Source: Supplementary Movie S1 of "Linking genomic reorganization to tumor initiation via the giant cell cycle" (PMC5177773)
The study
The authors expose cultured human ovarian cancer cell lines (Hey, SKOV3, OVCAR433) to a single overnight dose of paclitaxel, a drug that disables the mitotic spindle, let them recover in regular medium, and follow individual cells, including very large polyploid ones, by fluorescence time-lapse microscopy over days to weeks.

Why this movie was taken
It is the untreated control for the paclitaxel movies. It shows Hey cells that received no paclitaxel. Chromatin is labelled with histone H2B fused to a red fluorescent protein (red, marks the nucleus and chromosomes); microtubules are labelled with alpha-tubulin fused to EGFP (green, also outlines the cell body and would mark a spindle). There is a single two-colour panel of wide-field fluorescence. Frames are 12 min apart, for about 23 h in total (115 frames). Scale bar 50 µm. No clock is visible in the first and last frames.

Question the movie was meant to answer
How do the chromosomes, microtubules and shape of untreated Hey cells behave over about a day?

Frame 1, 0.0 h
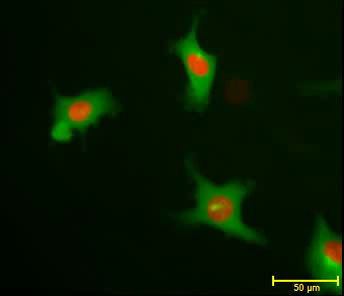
These Hey ovarian carcinoma cells are all in interphase or, in one case, perhaps on the edge of mitosis. Each cell whose nucleus is clear has a single, smooth-edged one, roughly 15 to 20 µm across by H2B, with no condensed chromosome plate and no bipolar spindle. Tubulin fills the cytoplasm and reaches into tapering protrusions, as expected for spread, mesenchymal-like cells that crawl individually; at this resolution single microtubules merge with unpolymerised tubulin.

The star-shaped lower cell is the one to watch. Its nucleus is large, round and mottled, and a short, bright tubulin focus overlies it. This is probably the centrosome region, possibly enlarging or separating before division, though a single frame cannot distinguish late G2 or prophase from an ordinary interphase centrosome. The cell on the left carries a rounded, tubulin-positive lobe without H2B, perhaps a large bleb or an attached cell fragment.

In a normal cycle, microtubules guide organelle transport and polarity, then rebuild as a spindle that splits replicated chromosomes between two daughters. Paclitaxel disrupts that step by over-stabilising microtubules. Without the drug, this movie tests the baseline: whether these cells round up, divide in two, respread and keep single, compact nuclei.

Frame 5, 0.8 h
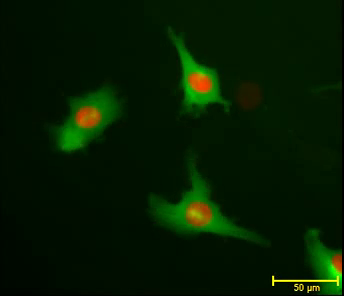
The cells are crawling and remodelling their edges, with no sign of mitotic entry. The lower cell loses its short protrusion on the upper right and broadens the opposite one into a lamella. Its nucleus follows by about 15 µm, in a different direction from its neighbours' nuclei, so this is migration rather than stage drift. Actin-driven protrusion and myosin contraction probably power it, while microtubules help maintain polarity and position the nucleus; only tubulin is labelled here.

The upper cell's nucleus advances a similar distance toward a ruffled, changing edge as the cytoplasm behind it narrows into a tail. In the left cell, the rounded lobe becomes a broad part of the cell body, favouring a bleb or protrusion that was reabsorbed or respread over a detached fragment.

The lower cell's tubulin focus sharpens at 0.2 h, blurs, then returns as a short streak, perhaps partly through focus changes. With no rounding, chromatin condensation or separated poles, imminent division now looks less likely.

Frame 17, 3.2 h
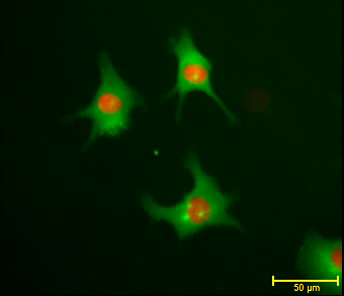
The lower cell may be approaching mitosis after all: its tubulin streak breaks into several foci by 2.0 h, and by 3.2 h two bright ones lie about 11 µm apart, one over the nucleus and one at its edge. These are probably centrosomes gaining microtubule-nucleating capacity and separating, which in late G2 and prophase is driven largely by kinesin-5. A fainter third spot could be an extra centrosome or a microtubule bundle. The chromatin looks patchy, but the cell remains spread, so mitotic entry is unproven; my earlier view that division was less likely now looks premature.

The upper cell reverses polarity. Its tail shortens until about 1.6 h, then a broad protrusion regrows on that side and the nucleus moves back about 14 µm, while the former ruffled edge is drawn into thin tails. The left cell's nucleus advances about 19 µm as its rear lobe narrows, then shortens, consistent with contraction and adhesion release at the back.

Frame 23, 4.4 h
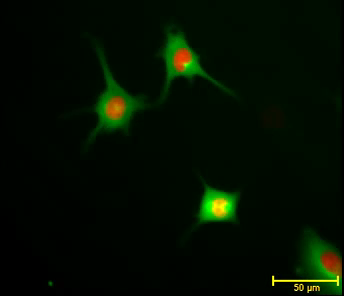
The lower cell has now entered mitosis. From 3.4 to 4.0 h it withdraws its longest protrusion while the tubulin foci persist, with a bright line crossing the nucleus between them, probably microtubules linking the separating centrosomes. By 4.2 h the foci flank the nucleus, whose area has shrunk by 20 to 30% since 3.2 h as its H2B brightens, consistent with prophase condensation before the cell rounds.

The decisive change takes at most one 12 min step: by 4.4 h the cell has contracted to about 30 µm, leaving thin retraction fibres, and its chromatin is packed into about 14 µm. Two tubulin masses about 12 µm apart now lie on either side of it, with the chromatin notched toward one, so the spindle is already two-poled. The nuclear envelope has probably broken down, letting microtubules reach the chromosomes in prometaphase; no metaphase plate is formed yet. Rounding generally requires adhesion disassembly (PMC9106588) and cortical actomyosin tension (PMC7423972); here it makes room for the spindle.

The upper cell stays in interphase, its nucleus notched around a tubulin focus, probably the centrosome. The left cell retracts its ruffled lobe.

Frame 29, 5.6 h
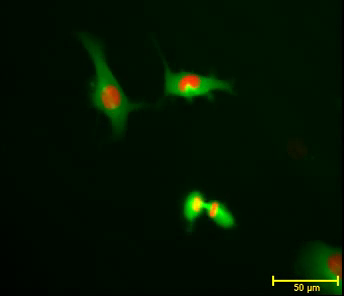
The lower cell completes a bipolar chromosome segregation and is now in telophase, cleaving into two. By 4.6 h its chromatin is gathering into a bar, and from 4.8 to 5.2 h it holds an edge-on metaphase plate in a rounded cell about 23 µm wide. Spindle-checkpoint signalling generally holds cells here until kinetochores attach. By 5.4 h two parallel H2B masses lie about 9 µm apart, so anaphase began within one 12 min step, probably through APC/C-triggered cohesin cleavage.

By 5.6 h the masses are about 14 µm apart and a narrow tubulin-positive bridge joins the daughters, consistent with actomyosin furrowing around central-spindle microtubules. No lagging chromatin is resolved, and the two-way split argues against the possible third focus acting as a separate pole. The daughters elongate away from the bridge, perhaps starting to respread; abscission is not yet visible.

The upper cell crawls on, its nucleus still notched around the tubulin focus; the left cell becomes spindle-shaped.

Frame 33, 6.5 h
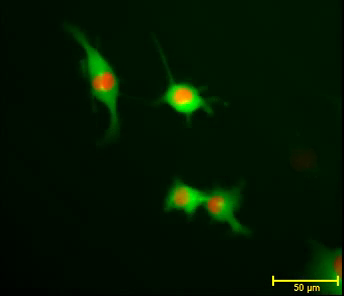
The two daughters are leaving mitosis and rebuilding interphase architecture. Their compact H2B bars have rounded by 6.5 h into single nuclei about 12 µm across, indicating chromatin decondensation, probably inside re-formed envelopes. The daughters push out protrusions from 5.9 h, then flatten, and their nuclei move from about 14 to 27 µm apart. Spreading adhesions probably pull them apart, but a tubulin-positive connection remains, so abscission is unproven.

The upper cell now rounds up, perhaps entering mitosis. Its broad arm withdraws progressively from 5.9 h, leaving thin fibres around a body about 25 µm wide, while its tubulin signal brightens, at least partly because the cell thickens. Its nucleus loses the notch, but no condensed plate or paired poles are resolved, so contraction during migration remains possible.

The left cell's nucleus advances about 14 µm and becomes bilobed along a tubulin-positive line. This is probably a nuclear groove holding microtubules, not chromosome segregation, since the cell stays spread.

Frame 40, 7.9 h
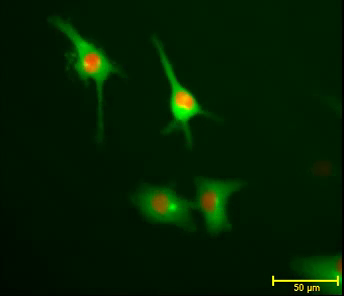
The daughters keep respreading into G1-like interphase cells, while the tubulin-positive bridge joining them narrows. Their nuclei separate from about 27 to nearly 40 µm by 7.5 h, then hold or fall back slightly. The bridge becomes a fine strand by 7.3 h and at 7.9 h is dim and short but still continuous, so it shows no visible cut; ESCRT-III-driven abscission may be near, but tubulin alone cannot show whether the membrane is sealed. From 7.5 h the left daughter shows a sharpening tubulin focus beside its nucleus, facing its sister. This is probably its centrosome rebuilding an interphase array, with a retracted midbody remnant less likely while the bridge persists.

The upper cell now looks like a migratory contraction, not mitotic entry: it keeps one uncondensed nucleus and from 6.7 h elongates, thickening its remaining fibre into a stout process.

The left cell's nucleus advances about 17 µm and regains a single rounded outline by 7.7 h as its tail thins, supporting a reversible nuclear groove.

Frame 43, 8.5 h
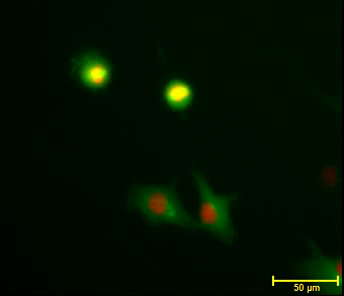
Both remaining cells now probably enter mitosis, about one 12 min step apart, as the first cell did. The left cell shortens its arm and tail by 8.1 h, and by 8.3 h it is a ball with compact H2B under intense tubulin. The upper cell keeps a smooth nucleus until 8.3 h, then by 8.5 h shrinks to about 20 µm, leaving faint retraction fibres. Nuclear envelope breakdown has probably let microtubules reach the chromosomes, though rounding also stacks tubulin over them. Neither cell shows a metaphase plate or clear poles; apoptosis is less likely without fragmented chromatin. My migratory-contraction reading of the upper cell now looks wrong or incomplete: its earlier rounding may have been a late G2 prelude.

The daughters stay spread in interphase. The right one elongates and its nucleus moves about 9 µm, while its sister's tubulin focus becomes diffuse. Their bridge never visibly breaks: the left daughter extends a lobe along it until bridge and process can no longer be told apart, so abscission remains unproven.

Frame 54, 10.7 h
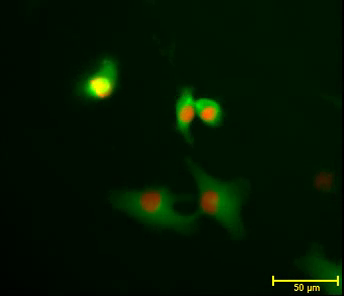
The upper cell completes a two-way division, confirming that its rounding was mitotic entry. Its chromatin narrows into a bar by 9.1 h, probably a tilted metaphase plate; by 9.5 h two H2B masses lie about 12 µm apart, and by 9.7 h about 15 µm, joined by a bright tubulin bridge, probably bundled central-spindle microtubules gathered by the furrow. About an hour from rounding to segregation matches the first cell. The new nuclei then swell and round as chromatin decondenses, but stay 13 to 16 µm apart: these daughters respread side by side, pulling apart less than the first pair did.

The left cell lags, staying round under strong tubulin for about two hours. From 8.7 to 9.3 h its H2B forms a bar lying across the long axis of its tubulin mass, probably an early plate, but instead of splitting it broadens into a disc by 9.7 h. Either the spindle tilts toward the viewer or alignment is lost; unattached kinetochores may be sustaining the spindle checkpoint. By 10.7 h the cell pushes out a lobe and its H2B edge turns irregular, but no separated sets are resolved, so mitotic exit without segregation and pre-death blebbing remain possible.

The first daughters spread further and now touch by two processes around a gap, so contact alone cannot show failed abscission.

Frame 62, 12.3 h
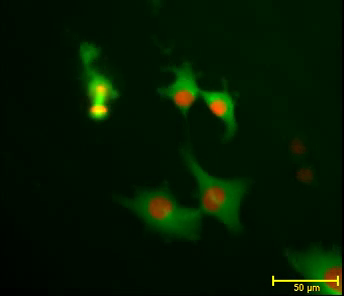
The left cell finally segregates its chromosomes, so its prolonged mitosis was a delay, not slippage or death. Its H2B narrows to a bar again at 11.1 to 11.3 h, turning by tens of degrees between frames, and stands as a sharp edge-on plate at 11.9 h. By 12.1 h two parallel sets lie about 9 µm apart with tubulin between them, and by 12.3 h they are about 15 µm apart across a bright, probably furrow-compacted central spindle, the axis having swung roughly 90°. Rounding to anaphase took nearly 4 h, against about 1 h in the others. With a plate-like bar so early, the cell was probably held at or near metaphase with a mobile spindle; a small H2B patch off the plate at 11.7 h may be unaligned chromosomes keeping the checkpoint active, or part of a tilted plate. The upper set looks smaller, possibly from tilt. A blebby, H2B-free lobe persists beside it.

A neighbour at the right, nearly lacking tubulin-EGFP, divides too: a plate at 10.9 to 11.3 h becomes two sets about 15 µm apart by 11.5 h, then rounding nuclei, so division is not limited to bright reporter cells.

The upper cell's daughters crawl apart, their nuclei reaching about 27 µm, still linked by a thin process. The left one also extends a fine process that meets the right first daughter's arm by 11.1 h, joining cells that are not sisters. The first daughters close the gap between their processes.

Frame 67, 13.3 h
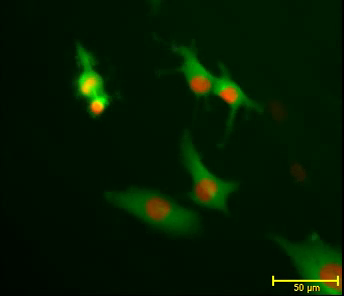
The late-dividing left cell exits mitosis, but its daughters respread poorly. Their H2B bars round into separate nuclei by 12.9 h, consistent with chromatin decondensation, yet the nuclei draw in to about 13 µm by 12.7 h before reaching only 18 µm apart. The cytoplasm stays bright, compact and ruffled, with a tubulin-containing loop briefly joining the daughters at 12.5 h. Cortical tension or adhesion may be abnormal after the long mitosis; early cell death is less likely without fragmented nuclei. The upper nucleus is now the larger, so its smaller set at 12.3 h was probably tilted; the lower nucleus is also brighter and more compact, so unequal segregation is not needed to explain the difference.

The first daughters withdraw the edges that face each other, opening a clear gap by 13.3 h while their nuclei stay about 40 µm apart. This favours completed abscission, though a dim strand could escape detection. The upper cell's daughters migrate the same way, nuclei closing to about 23 µm and still linked, while the fine process from the left one to the right first daughter thins almost to nothing. The tubulin-poor daughters separate fastest, from about 22 to 49 µm.

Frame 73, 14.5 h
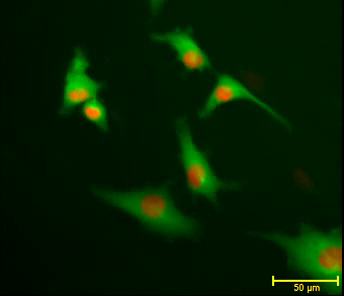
The late-dividing left cell's daughters are respreading after all, so their earlier poor spreading looks like a delay rather than a failure, and early death becomes less likely. The upper daughter flattens from 13.7 h into a broad triangle, and the lower stays rounded until about 14.1 h, then pushes out a pointed process away from its sister. Tubulin signal over both nuclei weakens, as expected when cells thin and adhesions rebuild. The nuclei remain intact but only about 17 µm apart, with a fine tubulin strand between them, so abscission is unproven.

The upper cell's daughters separate, nuclei moving from about 24 to 36 µm, mostly because the left one crawls away. Its sister's nucleus barely moves while it loses short fibres and extends a roughly 60 µm process, probably microtubule-supported. Their link thins to near invisibility.

The first daughters keep their gap, supporting completed abscission. One tubulin-poor daughter travels about 30 µm, widening that pair to about 84 µm. No cell enters mitosis.

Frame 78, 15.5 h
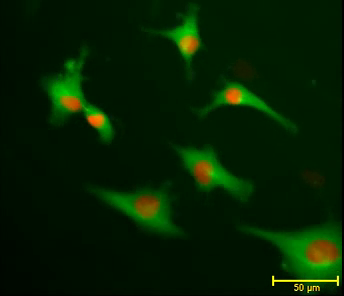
The late-dividing cell's daughters now pull apart, their nuclei separating from about 17 to 23 µm, mostly after 14.9 h. The lower daughter elongates and broadens its leading tip while its sister spreads a lamella the other way, so opposed traction probably stretches the junction into the narrow waist seen by 15.5 h. A bright tubulin streak there suggests bundled midbody microtubules and unfinished abscission. The lower nucleus remains smaller and brighter in H2B, perhaps because that cell is less flattened.

The right first daughter repolarises: its long process shortens as a small side protrusion widens into a stout lobe, while its nucleus moves only about 6 µm.

The upper cell's daughters reach about 52 µm apart without a traceable link, favouring completed abscission, although the left one grows a new process toward its sister's side. The tubulin-poor pair widens to nearly 100 µm. The cell at the lower-right edge, probably the one lying there since the start, now brings its whole nucleus into view; it is single and about 25 µm long, possibly late G2 or higher ploidy. No cell enters mitosis.

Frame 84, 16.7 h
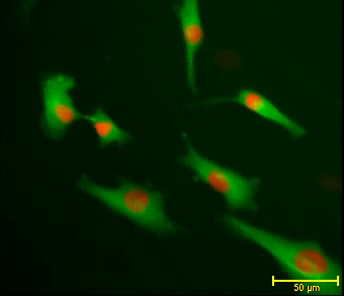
The cells remain in interphase, and sister cells disperse by polarised crawling. The upper cell's right daughter shows this best: its nucleus advances about 16 µm into the long process, which thickens while its tip gains only about 6 µm, and its rear lobe thins into a trailing tail. Brighter tubulin just ahead of the nucleus probably marks the centrosome, with microtubules coupling the nucleus to the leading side as actomyosin contracts the rear. Its sister sheds its side arm by 15.9 h and becomes bipolar; their nuclei reach about 69 µm apart.

The late-dividing cell's daughters stretch their waist into a thin tubulin-positive strand as their nuclei separate from about 23 to 32 µm. The connection persists over four hours after anaphase, so abscission remains unproven; in HeLa cells, pulling on the bridge delays abscission (PMC9730121), and opposed crawling could do the same here. The lower daughter now spreads into several points but keeps a smaller, brighter nucleus. Its total H2B matches its sister's to within about 5%, so the nucleus is more compact or thicker, not visibly short of chromatin.

The first daughters also separate, to about 65 µm. The large-nucleus cell moves inward behind a thickening process, without rounding.

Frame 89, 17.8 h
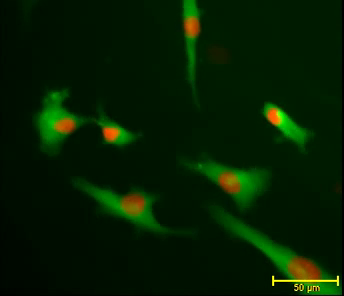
The upper cell's right daughter completes a migration cycle by releasing its rear. Its trailing tail thins by 16.9 h, shrinks to a stub by 17.4 h and is gone by 17.6 h. Its nucleus advances about 19 µm while its front gains far less and splays into a fork, so the body shortens. Adhesion release and rear actomyosin contraction probably drive this. Bright tubulin stays just ahead of the nucleus, supporting a forward centrosome. Its sister moves the opposite way, taking their nuclei to about 94 µm apart.

The right first daughter draws in its long rear process by 16.9 h and spreads a fan-like lamella at the opposite end, although a thin rear process reappears. Its sister grows a tapering process of its own.

The late-dividing pair reaches about 36 µm. Their strand thins and dims until about 17.4 h, then holds steady and stays continuous, so there is no sign yet of a cut. The large-nucleus cell's process lengthens while its nucleus shifts about 8 µm sideways instead of following, so protrusion and nuclear movement are uncoupled here. No cell enters mitosis.

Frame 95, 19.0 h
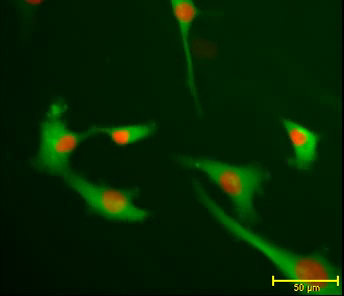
The left first daughter completes a migration step, probably by releasing its rear adhesions. Its trailing process is long until 18.2 h, shortens by 18.4 h and is almost gone by 18.6 h, while the nucleus, briefly flattened on one side at 18.2 h, advances steadily by about 15 µm. By 19.0 h its front meets or overlaps the upper daughter of the late-dividing pair, which spreads toward it; no recoil is visible yet.

That late pair separates to about 42 µm, yet their tubulin-positive link stays continuous and about as bright as at 17.8 h, nearly seven hours after anaphase. Late abscission is one reading; overlapping tails could also look continuous.

The upper cell's right daughter moves its nucleus about 24 µm and compacts as its front turns. Its sister's nucleus moves about 13 µm the other way while its thinned tail stays extended, probably because the tip remains anchored. The large-nucleus cell lengthens and thins its process without carrying its nucleus along. No cell enters mitosis.

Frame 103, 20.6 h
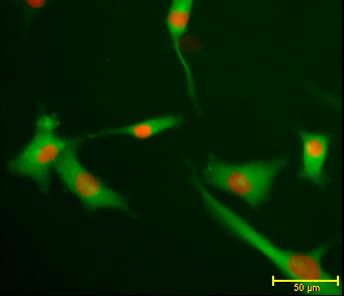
The late-dividing cell's daughters are moving apart rapidly, probably tearing or finishing what remains of their junction. Their nuclei separate steadily from about 42 to 75 µm, and the tubulin link thins to a dim strand by 19.6 h. By 20.6 h it is mostly the lower daughter's tapering tail, which ends near both its sister and the left first daughter, so abscission is likely but unproven.

The left first daughter shows no recoil after contact. Its nucleus advances about 24 µm, and by 20.4 h its broad front bends and slides along the upper late daughter, which extends a lobe away and moves its nucleus about 16 µm. Contact inhibition may steer both, although the upper daughter was already heading that way.

The right first daughter withdraws its rear process between 20.0 and 20.4 h, widening sideways. The upper cell's left daughter draws its nucleus back about 7 µm toward its persistent tail, consistent with the tail remaining anchored. No cell enters mitosis; the visible first daughters have stayed mononucleate for about 15 h since anaphase.

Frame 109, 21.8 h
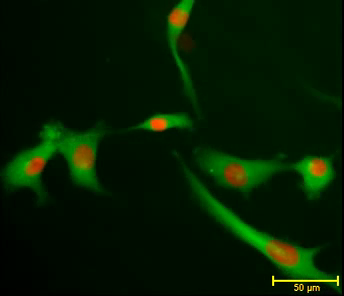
The upper late daughter and the left first daughter are pulling their bodies apart, though a ruffled edge still joins them. The upper late daughter's nucleus retreats about 13 µm, which is compatible with contact inhibition. The first daughter does not retreat: its nucleus advances about 21 µm as its rear shortens and its front widens sideways, so contact seems to redirect it.

The late sisters' nuclei reach about 100 µm apart. The lower one's thinning tail now ends at the first daughter's new side protrusion, further favouring abscission.

The right first daughter and the upper cell's right daughter grow toward each other and are joined by a thin tubulin-positive link from about 21.2 h. Like the fine link first seen at 11.1 h, it joins cells that are not sisters, so such links alone are poor evidence of unfinished abscission.

The large-nucleus cell finally carries its nucleus about 20 µm into its long process, probably by actomyosin and microtubule-based forces, so that process now looks like a true leading side. No cell enters mitosis.

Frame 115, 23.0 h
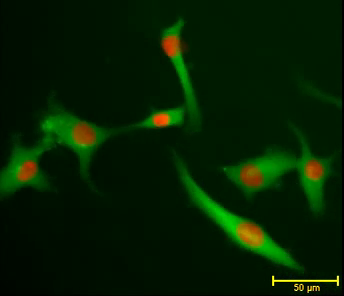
The untreated cells end the day crawling in interphase, with no new mitosis. The large-nucleus cell completes its move: its nucleus advances about 29 µm while its leading tip barely shifts, and its forked rear narrows, then pulls in, consistent with adhesion release and actomyosin contraction.

The upper cell's left daughter reverses polarity. Its nucleus moves about 23 µm into the former tail, which thickens and blunts as the opposite process retracts, so that "tail" now looks like the new front.

The left first daughter turns, its nucleus moving about 17 µm toward the ruffled contact, while the upper late daughter edges away and their connection becomes beaded. Its other process thickens to meet the lower late daughter's tail. The right first daughter narrows its rear to a point and advances about 13 µm against its neighbour.

Every followed division was two-way, and the tubulin-bright daughters still in view keep single, smooth nuclei, over 17 h after anaphase in the first pair.

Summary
Untreated Hey cells alternate between crawling in interphase and brief, two-way mitoses. In interphase, tubulin fills a spread, polarised cell, and the nucleus follows as the cell extends one side and retracts the other, probably through actomyosin and microtubule forces. For division, the cell withdraws its arms, rounds and condenses its chromatin, and microtubules segregate the chromosomes.

The lower cell separated its tubulin foci by 3.2 h, rounded around two spindle poles at 4.4 h, held a plate at 4.8–5.2 h and was in anaphase by 5.4 h. The upper cell compacted at 8.5 h and was in anaphase by 9.5 h. The left cell rounded at 8.3 h and formed a plate-like bar by 8.7 h, but reached anaphase only by 12.1 h. A tubulin-poor neighbour divided at 11.3–11.5 h.

Daughters rounded up single nuclei and respread, the late pair slowly. They then dispersed, reversing polarity, releasing tails and meeting neighbours. No further mitosis began before 23.0 h.

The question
The movie answers this clearly for the few cells in view, but only partly for the population. Chromosomes cycle from one smooth nucleus to a compact mass, then two sets and two single nuclei. Interphase tubulin fills the cytoplasm, forms two poles in the lower cell at mitotic entry, and bridges the separating sets. Cells change from spread to round, then respread and elongate.

The 3.2–6.5 h frames show the sequence best; 8.9–10.7 h and 11.9–14.5 h repeat it, and 23.0 h shows mononucleate daughters. Four divisions cannot establish error rates, no daughter is seen dividing again, and wide-field tubulin does not resolve spindle fibres or prove abscission.

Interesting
First, the left cell took nearly 4 h from rounding to anaphase, against about 1 h in the first two divisions. Its H2B was bar-like at 8.7–9.3 h, then disc-like, then a turning bar before the plate at 11.9 h, so it was probably held at or near metaphase with a mobile spindle. The delay is clear; a few unaligned chromosomes, loss of alignment or slow checkpoint release are guesses. One daughter kept a smaller, brighter nucleus, but the sisters' total H2B agrees within about 5% where it is not clipped, which argues against gross unequal segregation and for a more compact or less flattened nucleus; loss of single chromosomes would escape this measure. Confocal imaging of kinetochores and Mad1/Mad2, brief checkpoint inhibition, and chromosome counts in daughters would separate the causes.

Second, tubulin-positive links joined sisters for hours, about seven in the late pair, but they also formed between non-sisters at about 11.1 and 21.2 h. Some could be late abscission, others contact or overlapping processes; ovarian cancer cells can also form tunnelling nanotubes (PMC5190014), which nothing here identifies. The links are clear, their nature uncertain. Membrane and midbody markers, with photoactivated GFP to test cytoplasmic exchange, would help.

Third, the lower-right cell had a nucleus 25 to nearly 30 µm long and was never seen dividing. By 23.0 h the nucleus covers about the area of the lower cell's before division, and its total H2B is about 1.7 times that of a first daughter and close to the lower cell's. If reporter expression is similar, that fits a late S or G2 cell that was flattened better than a polyploid one, but confidence is low. A FUCCI reporter, DNA quantification and longer tracking would test it.

